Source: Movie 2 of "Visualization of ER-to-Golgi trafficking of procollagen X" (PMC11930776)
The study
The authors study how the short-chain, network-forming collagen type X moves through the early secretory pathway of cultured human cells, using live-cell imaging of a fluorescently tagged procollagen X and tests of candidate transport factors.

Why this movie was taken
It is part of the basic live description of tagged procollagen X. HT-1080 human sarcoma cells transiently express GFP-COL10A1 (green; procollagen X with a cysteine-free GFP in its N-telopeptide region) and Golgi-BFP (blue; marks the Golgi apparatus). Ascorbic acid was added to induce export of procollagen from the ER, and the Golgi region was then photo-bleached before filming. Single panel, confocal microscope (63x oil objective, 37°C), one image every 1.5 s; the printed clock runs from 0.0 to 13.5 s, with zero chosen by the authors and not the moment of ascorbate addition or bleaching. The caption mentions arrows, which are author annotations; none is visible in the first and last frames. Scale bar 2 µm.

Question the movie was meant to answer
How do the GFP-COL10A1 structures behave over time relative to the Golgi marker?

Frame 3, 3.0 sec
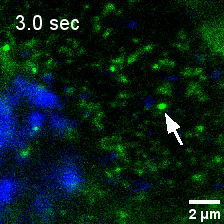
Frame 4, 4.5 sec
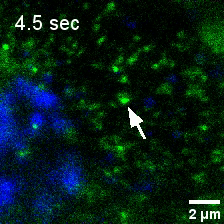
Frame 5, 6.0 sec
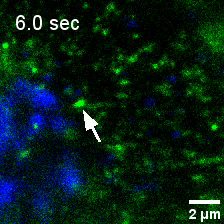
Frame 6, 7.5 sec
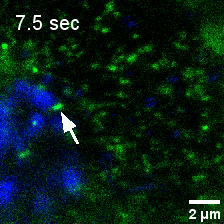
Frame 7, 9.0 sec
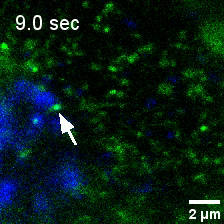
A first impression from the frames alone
Long-range procollagen X carrier with no detectable Golgi marker makes a directed run to the Golgi. In the frames, one compact GFP body covers about 6.7 µm in 4.5 s and then stops abruptly at the Golgi, with no detectable BFP along the way. Established knowledge: such speeds and directedness fit dynein-driven ER-to-Golgi transport, while short-range transfer at exit sites next to the Golgi has also been proposed for procollagen. Inference: this short-chain collagen can use a discrete mobile carrier. Most other GFP structures barely move, so this could be a minor route. Object identity between frames is inferred from 1.5 s sampling.

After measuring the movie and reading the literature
Collagen X carrier dashes to the Golgi
In one cell, a small bright package of collagen X crosses about 7 micrometres in under five seconds and stops at the Golgi edge, which is the event the authors filmed, marked with arrows and reported.

What could not be tested comes first: the movie has no faster sampling, no ER or ERGIC marker, and no microtubule or motor inhibition, so ER origin and dynein remain inferences. Flux was not measured, so the 'minor route' idea has no support.

Procollagen must pass from the endoplasmic reticulum to the Golgi, and it is debated whether it rides in mobile carriers or crosses short gaps beside the Golgi. Here 1 compact GFP-collagen X body in 1 cell runs inward and stops at the edge of the Golgi marker.

The run is real. Between frames 3 and 6 the body moves 6.71 µm net along a 6.77 µm path, about 1.5 µm/s with steps up to 1.92 µm/s, then 0.11 µm in the next interval. Drift is at most 0.4 pixel. A weaker link to frame 2 would make it 8.26 µm. Its faint blue signal equals that on other bright green spots, with an equal red signal in a movie without red, so it is spill; loose BFP puncta are readily found.

Evidence against secure identity: geometry alone gives comparable runs in 4.7-8.3% of frame shuffles with bright spots and 28-29% with dimmer ones. When peak brightness must also match within 20 levels, only this body qualifies and shuffles give 0-0.3%; without the body no run remains. That rule was chosen afterwards, and the body is partly saturated.

All 5 of 5 other movies show an arrowed fast carrier, with fastest steps of 1.40-2.42 µm/s. These are author-selected, and no movie without ascorbate exists.

The best explanation, about 90% for this event, is a pre-Golgi carrier arriving at the Golgi. Its speed lies inside the published 0.2-3.1 µm/s and above the about 0.5 µm/s of ER-attached sliding. Lacking Golgi marker is what a pre-Golgi carrier should show.

The finding is the stated subject of the movie: the caption names the arrowed vesicle and the text cites Movie 2 as confirming its direction. The paper counts such vesicles with and without ascorbate, measures alpha1-antitrypsin and RAB1B overlap, and discusses short-loop transfer. Figs 1-5 were viewed; Suppl. Fig. 3 is unavailable. The nearest other paper opened, PMC10511052, reports direct Golgi-bound procollagen IV vesicles in the same cell line. Only the speed and the spill check are additions. The observation is correct, ordinary and already reported.

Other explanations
(1) Different spots linked by eye: about 4%. For: 1.5 s gaps, geometry-only chance 4-29%. Against: brightness-matched shuffles 0-0.3%, and no run without the body. (2) A body not derived from the ER (retrograde, endosomal, lysosomal): about 5%. For: no identifying marker in this movie. Against: Golgi bleached beforehand, inward motion, RAB1B/ERGIC53-positive carriers in sister movies. (3) Sliding of an ER-attached exit site: about 1%. Against: 0.95-1.9 µm/s exceeds the about 0.5 µm/s reported for sliding. (4) Drift: excluded. (5) 'Minor route because most other spots barely move': untested; static spots may be ER cut by the optical section, and flux was not measured.

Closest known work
PMC11930776 (source, opened): the same event, arrowed and described. PMC10511052 (nearest other paper, passages opened): same laboratory, HT-1080, Golgi bleaching; GFP-procollagen IV vesicles 'emerged from the ER and directly moved toward the Golgi area'; differs in collagen type and absence of ERGIC membranes. PMC4021352 (passages): tsO45-G-GFP carriers at 0.2-3.1 µm/s, tracks shortened by dynein depletion; different cargo, motors tested. PMC7390636 (passages): Rab1-dependent carriers, ER-tethered COPII sliding at about 0.5 µm/s; no procollagen X. McCaughey 2019 PMC6400576: tried, not in the open collection. Hirata 2022 (procollagen III): cited in the source, not opened. Left as new: only this carrier's speed and the BFP spill check, neither a new biological finding.

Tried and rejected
Drift as the source of motion. Weak BFP on the carrier: equal blue and red excess on other GFP spots. Chance linking: not excluded by geometry, disfavoured once brightness is required to match. A second transient spot at (99,103) then (92,104) in frames 8-9 is too short to be a run. First script failed on an import; the first arrow detector failed on Movie 6, replaced in a check.

